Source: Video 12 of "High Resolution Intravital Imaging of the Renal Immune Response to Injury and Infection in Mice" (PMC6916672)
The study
The authors hold the exposed kidney of living, anaesthetised mice still under a vacuum window, film the superficial cortex by confocal microscopy, and study immune cells and circulation in unchallenged kidneys and after local injury or infection.

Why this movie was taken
It assesses blood flow near infused tubules. In one CX3CR1+/GFP mouse, one tubule was infused with uropathogenic E. coli (UPEC) and another with sterile PBS (sham); filming was 3.5 h after infection. Red is TRITC-dextran (500 kDa), injected intravenously as a circulation tracer; red blood cells are unstained and displace it, so they appear as black dots. The caption does not say whether GFP (CX3CR1-positive cells or bacteria) is displayed. After a title card, views follow in sequence: untouched surrounding area (to about 3 s of playback), UPEC-infused tubule (4 to 21 s), PBS-infused tubule (21 to 25 s). Recorded at 2 frames per second for 150 s, exported at 12. The printed clock appears to be min:s; whether it runs continuously across views is unsure. Scale bar 50 µm.

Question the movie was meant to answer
What does blood flow look like in the capillaries of the untouched area and near the UPEC- and PBS-infused tubules, and does it differ between them?

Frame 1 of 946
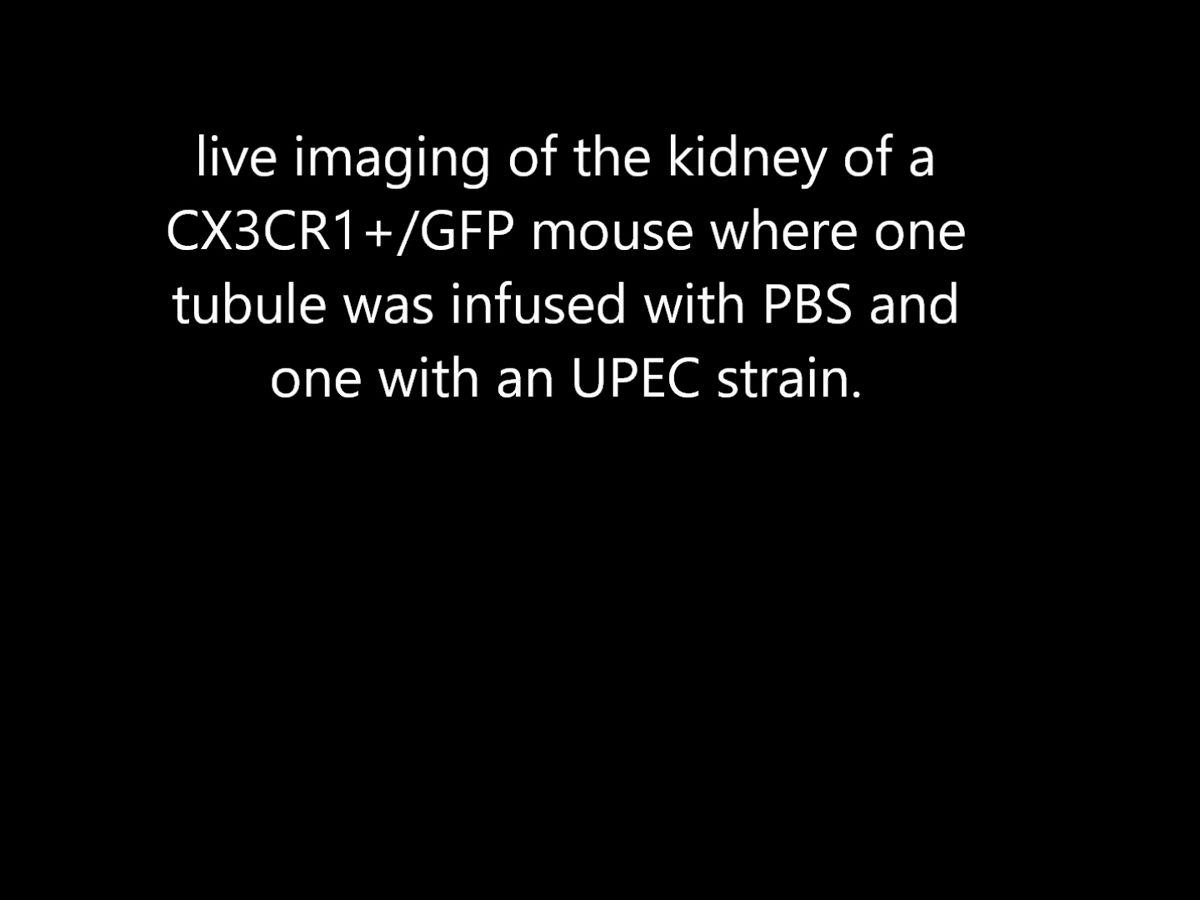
The system is the superficial renal cortex of a living mouse, where tubules lie packed together and a mesh of peritubular capillaries runs through the narrow spaces between them. In a healthy kidney, blood leaving the glomeruli enters these capillaries, supplies the energy-hungry tubular epithelium with oxygen and takes back the water and solutes it reabsorbs. CX3CR1-positive mononuclear phagocytes, many of them resident, occupy the same interstitium; here they carry GFP.

The 500 kDa dextran is too large to pass readily through the glomerular filter or intact capillary walls, so it should mark plasma. Red cells exclude it, and their dark shadows should streak or flicker past where blood moves and hold their positions where it has stopped.

The experiment asks whether bacteria inside one tubule alter flow in the capillaries outside it. In other work on UPEC-infused tubules, nearby capillaries clotted and shut down within hours, which probably helps confine the bacteria. The PBS-infused tubule controls for the puncture and added fluid, and untouched cortex gives the baseline.

This frame shows only the title card naming the two infusions, so no tissue is visible and the state of the circulation at 3.5 h cannot yet be judged.

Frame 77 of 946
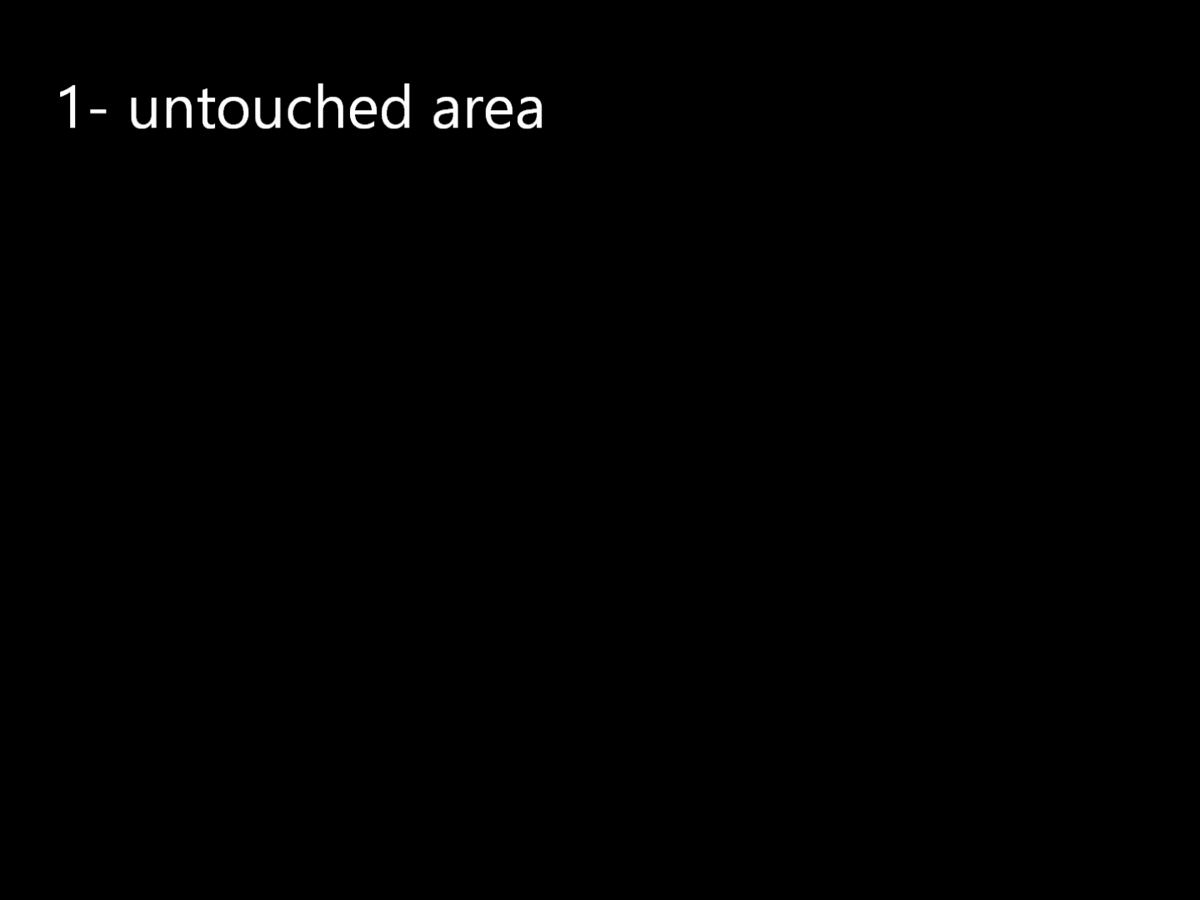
The kidney itself is still out of view: this card only announces the untouched cortex, so nothing can yet be said about its blood flow.

The peritubular capillaries in this region are the internal baseline. They share the same heart, blood pressure, anaesthesia and probably a similar vacuum hold as those beside the infused tubules, so brisk flow here would argue that any stasis found later is local rather than a failing circulation or a compressed kidney.

Red cells in healthy capillaries typically travel hundreds of micrometres per second, so at two frames per second a given cell should be replaced by others between frames. Normal perfusion should therefore appear as a constantly changing pattern of dark shadows in the dextran-filled plasma, whereas shadows that persist from frame to frame would mean slowed or stopped blood.

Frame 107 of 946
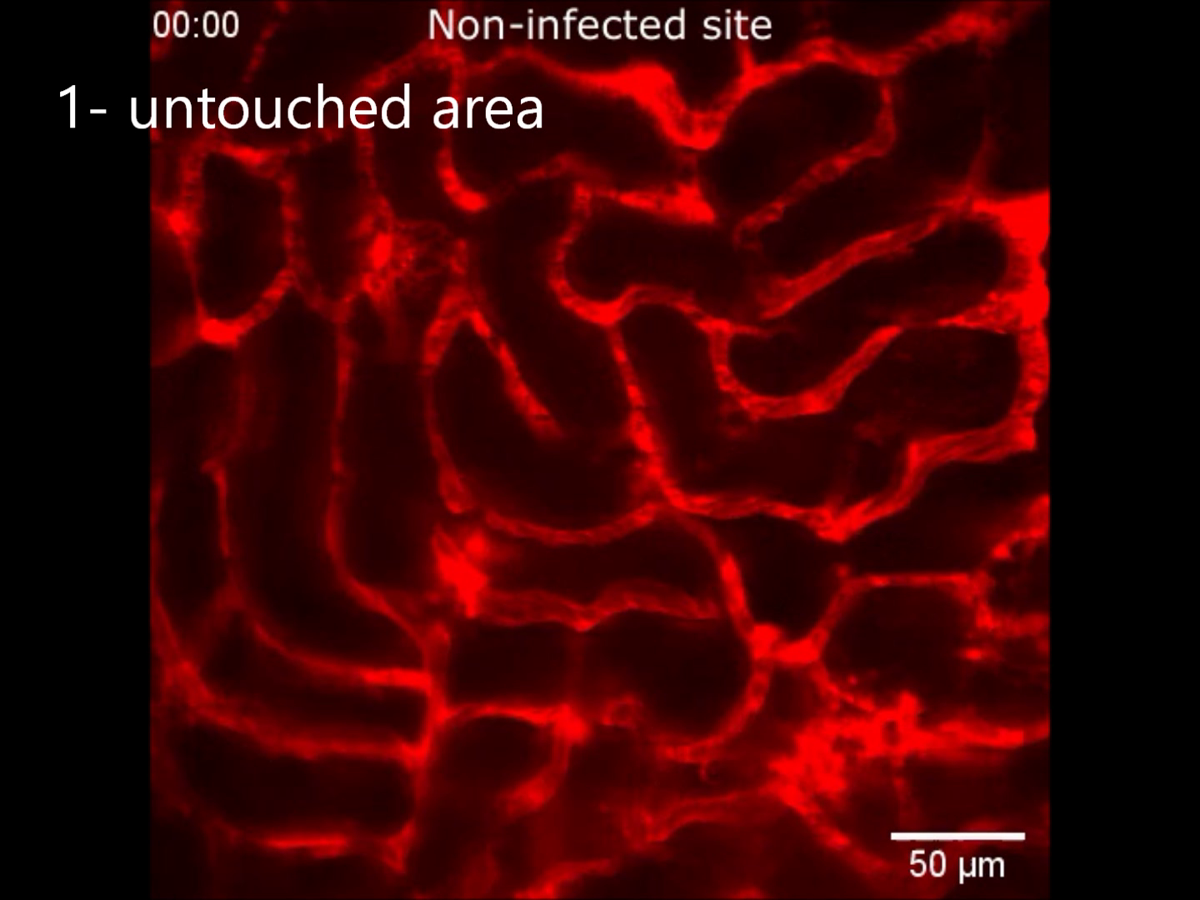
The untouched cortex has an open, plasma-filled capillary network: TRITC-dextran outlines a continuous mesh, mostly 6-10 µm wide, looping around nearly every tubule, so blood is reaching this tissue. The tubules, about 30-40 µm across, stay dark in both epithelium and lumen, as expected if the glomerular filter and capillary walls are holding back the 500 kDa tracer.

Several capillaries carry fine lengthwise streaks or mottling rather than sharp cell-shaped gaps. Moving red cells smeared during the scan would probably look like this, whereas packed, stationary cells should leave discrete dark shadows. A single frame cannot prove flow, though, since tracer could also fill a vessel that stalled after injection.

The smooth, brighter junctions probably reflect wider plasma-filled segments where capillaries meet. One bright patch is different: it has a ragged, scalloped edge, spans roughly 50-60 µm and joins several capillaries. It could be a small venule, tracer taken up by phagocytes, or a minor leak, so even uninjured cortex can hold such a patch. No separate GFP signal is evident, so CX3CR1-positive cells cannot be assessed here.

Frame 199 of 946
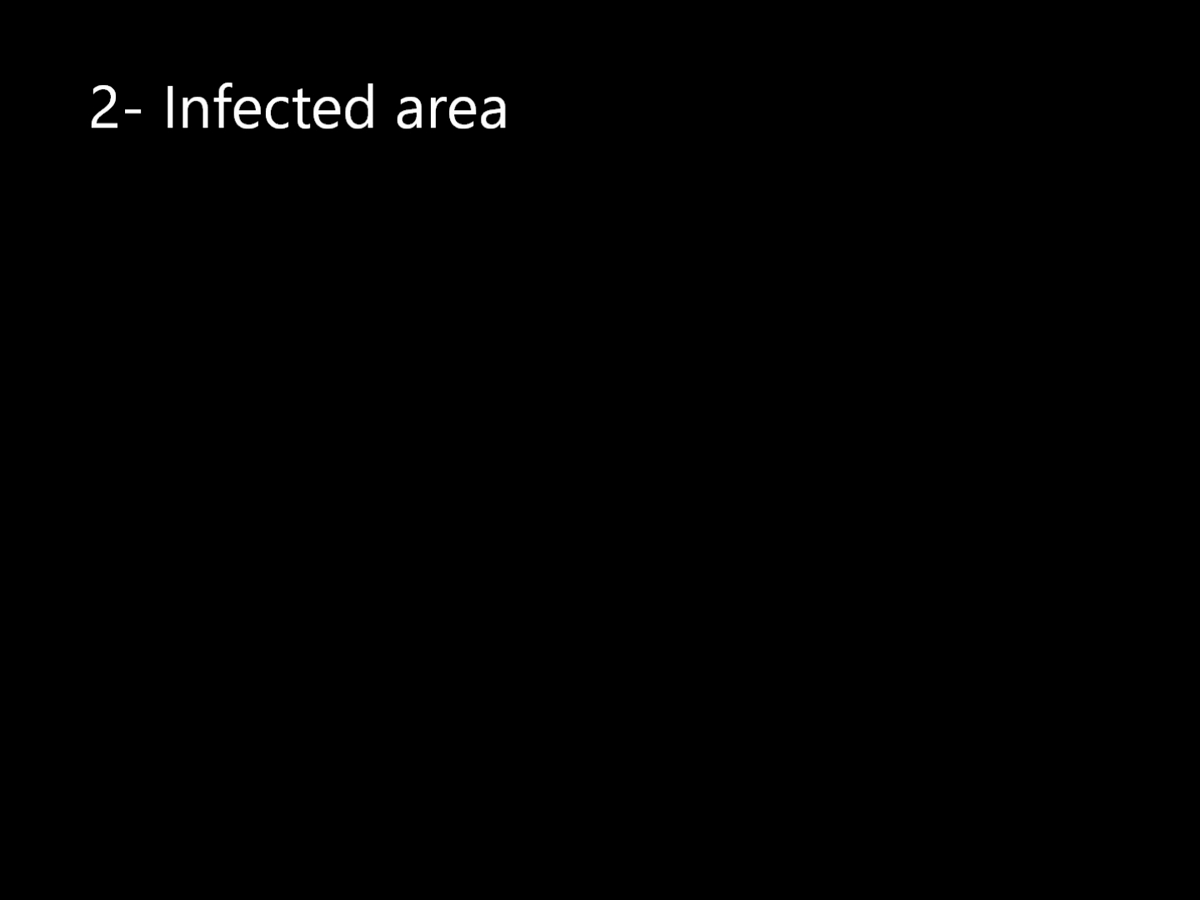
The untouched cortex is perfused, giving a working baseline for the infected site in about 17 s of viewing. While the tissue lies almost still and in focus early in the view, the streaks, mottling and crossbands inside most capillaries are replaced within about half a second, while the plasma-filled outlines persist. Red cells passing through and being replaced by others would produce this, whereas a stalled column should have kept its shadows in place. Speed and direction cannot be read at this frame rate. The ragged bright patch noted earlier changes less than the capillaries around it, so it is not a vessel in which passing cells can be seen.

The whole network then slides as the view pans by nearly 180 µm, probably by moving the stage, and the newly exposed capillaries are also filled wherever the focus holds, with no extensive region lacking tracer. Tubule lumens remain dark, so no gross dextran leak into them is evident. The kidney's general circulation therefore seems intact. The current card only announces the infected area, so its capillaries cannot yet be compared.

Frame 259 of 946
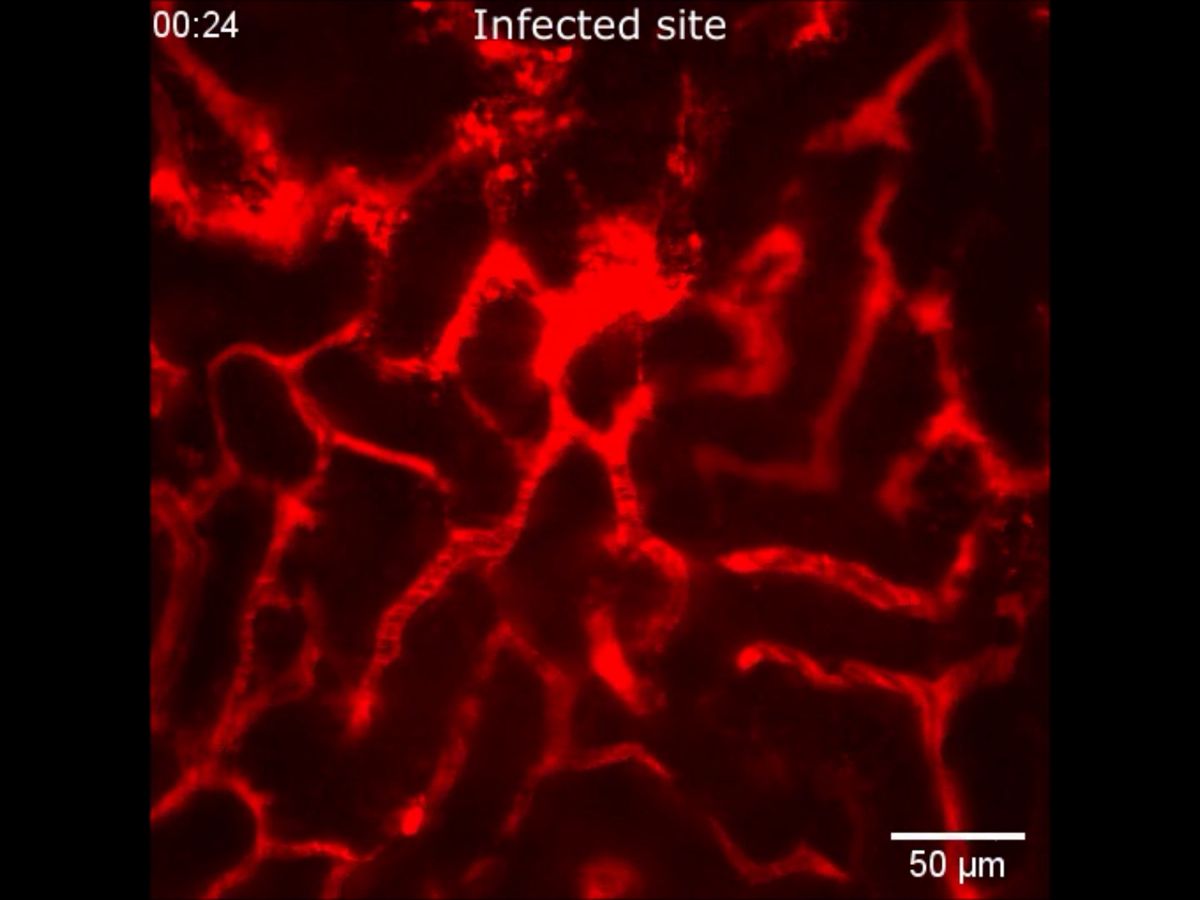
The capillary bed at the UPEC-infected site is patchy: some vessels probably still carry blood, while others look blocked and leaky. In the worst-affected part, the continuous mesh seen in untouched cortex breaks into granular fragments, with dark stretches between tubules where plasma tracer is missing. Dark dots a few micrometres across crowd the fragments, as packed, stationary red cells would, possibly held in clots.

Beside them, TRITC-dextran fills ragged patches some 30-40 µm wide, far broader than a capillary. The largest is more than twice the area of the ragged patch in untouched cortex. Plasma has probably leaked through damaged endothelium into the interstitium, but because a smaller patch occurs without injury, a venule, dilated vessels or tracer taken up by phagocytes remain possible. Bacterial toxins and inflammatory signals crossing the tubule wall could cause such injury, as could the micropuncture itself, so the PBS site matters.

Capillaries farther away keep smooth outlines with fine crossbands, the pattern expected of moving red cells. Stasis remains unproven until the dark dots are seen to hold their places.

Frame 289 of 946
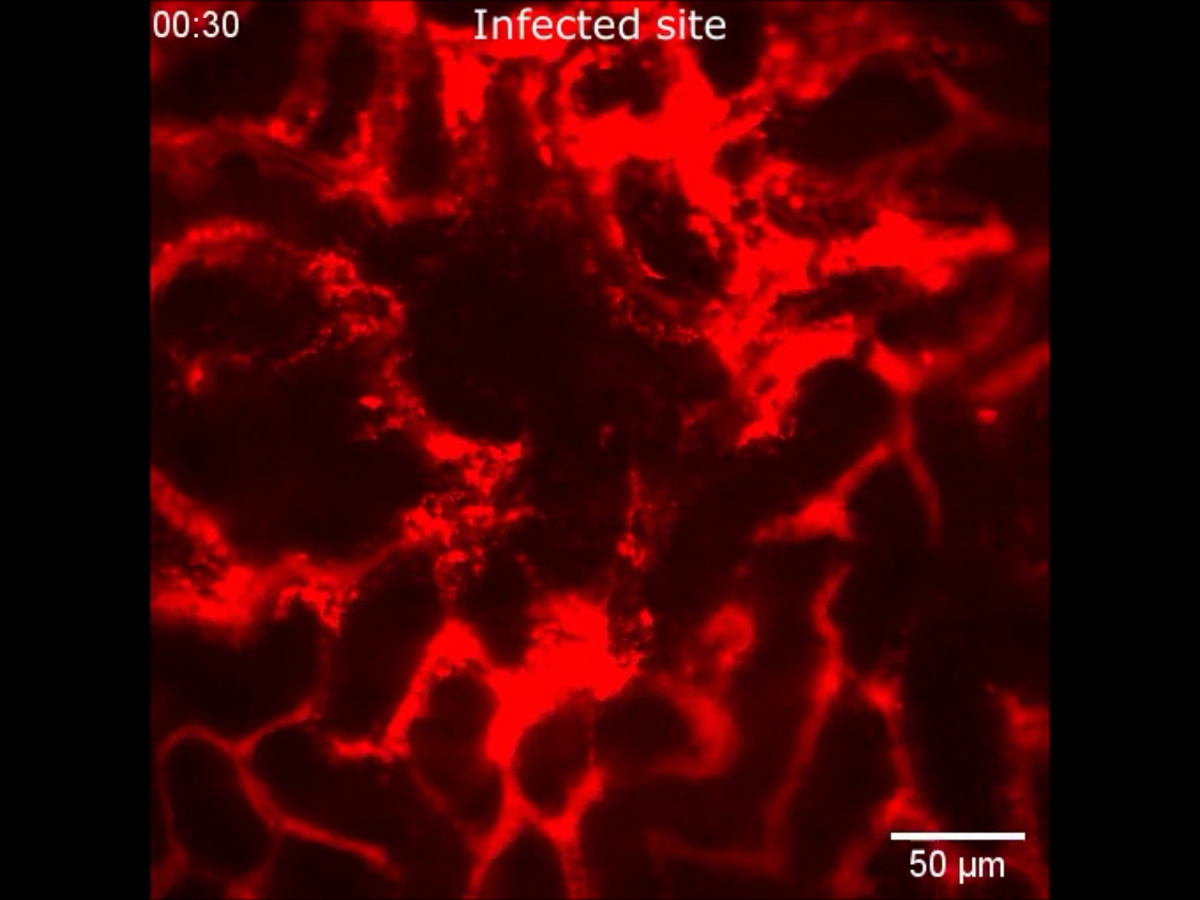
Blood has probably stopped in the capillaries at the core of the infected site. As the stage pans toward it, the granular dextran fragments keep nearly the same arrangement for about 6 s, while moving red cells would have reshuffled them within a frame or two. This strengthens the earlier reading of packed, stationary cells, possibly in clots.

The newly exposed core has lost the capillary mesh: a zone about 80-90 µm across, wider than a typical tubule here, holds almost no plasma tracer. Vessels there may have closed before the dextran was injected, or a swollen infused tubule may fill the space.

Around this zone, broad ragged pools of dextran merge between tubules, suggesting damaged, leaky endothelium. The pools that stay in view do not visibly spread, so most leakage probably came earlier. Smooth capillaries persist tens of micrometres away, which points to a local failure. Whether infection or puncture caused it awaits the PBS site.

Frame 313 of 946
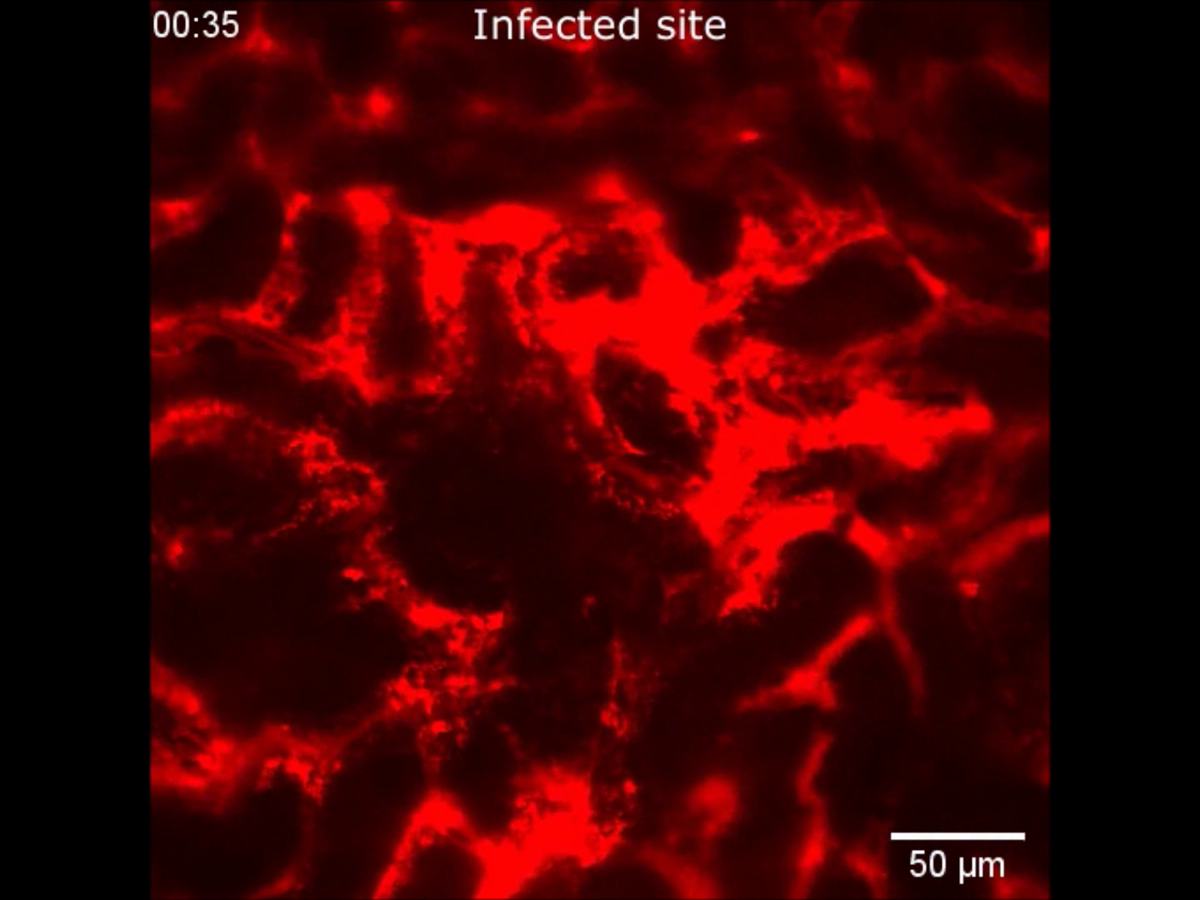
Blood in the core of the infected site remains stopped, and no plasma reaches its centre over these 5 s. The granular dextran along the core's edge and the small dark gaps within the neighbouring pools move only with the panning tissue and keep their arrangement, as clotted or packed red cells would.

The tissue briefly shifts in depth, probably with breathing, then returns to the same pattern. In that other plane, many ragged pools give way to smoother bands around tubules, yet the centre stays dark. The apparent leakage is therefore uneven with depth, while the loss of plasma-filled vessels extends through at least both planes.

A thin line of tracer persists inside one oval, tubule-like profile beside the largest pool. Leaked plasma may have entered a damaged tubule wall, though a collapsed vessel could look alike. The pools do not visibly grow. Capillaries farther out retain smooth, filled outlines, but the newly exposed tissue is too blurred to judge flow.

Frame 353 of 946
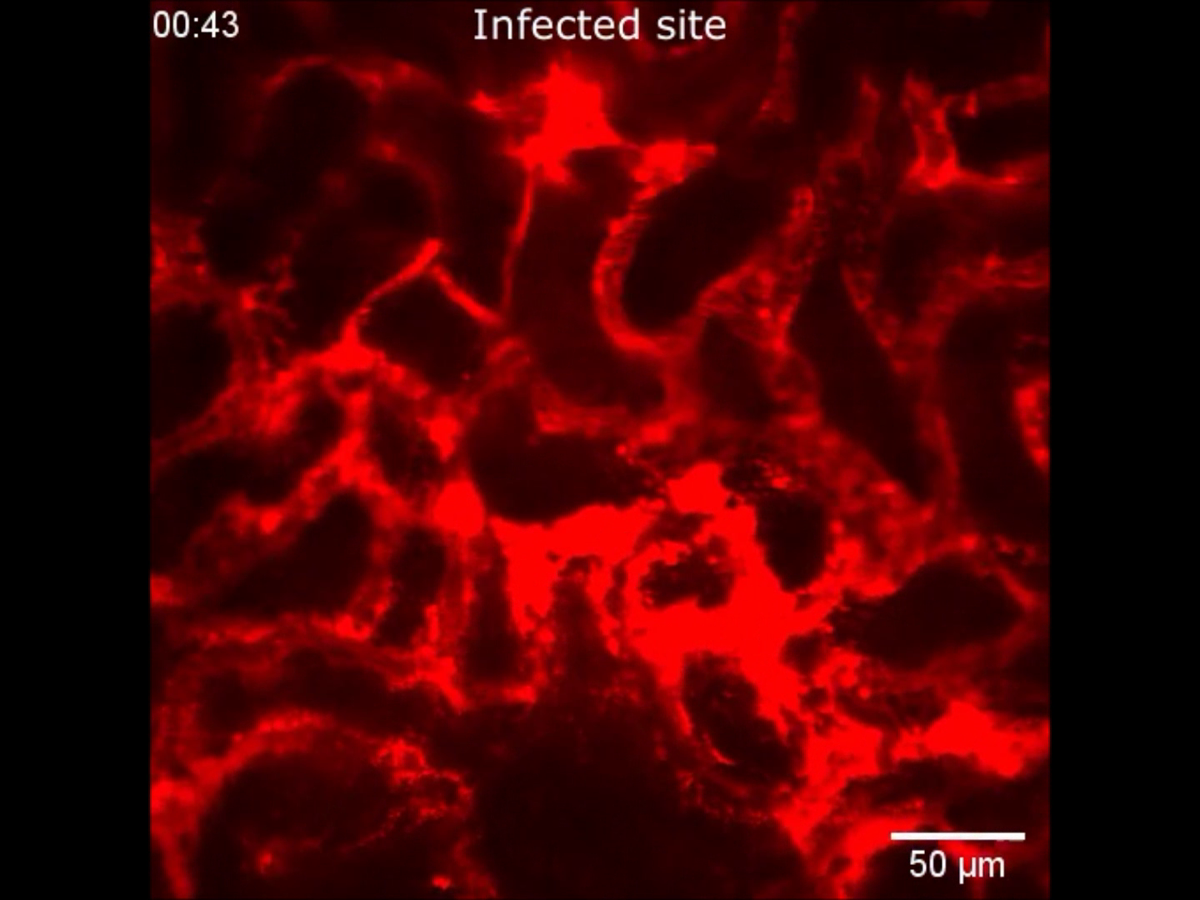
The circulatory failure has an edge: as the stage pans outward from the dark core, a nearly continuous capillary mesh reappears within about 50 µm of the large dextran pools. One capillary curves around a tubule end with fine crossbands, and broader vessels nearby are mottled with small dark gaps, as in untouched cortex. Red cells are probably still passing there, but this tissue is sharp only at the end, so flow is not yet shown.

At the core itself nothing restarts. The pools and the ragged dark spaces inside them keep their shapes for about 8 s, apart from blurring and returning with focus, and the dark specks beside the uppermost pool hold their arrangement, which fits packed red cells.

Another bright, star-shaped patch lies roughly 150 µm from the main pools, with intact thin capillaries joining it. It could be a separate leak, but a small venule collecting those capillaries would look similar.

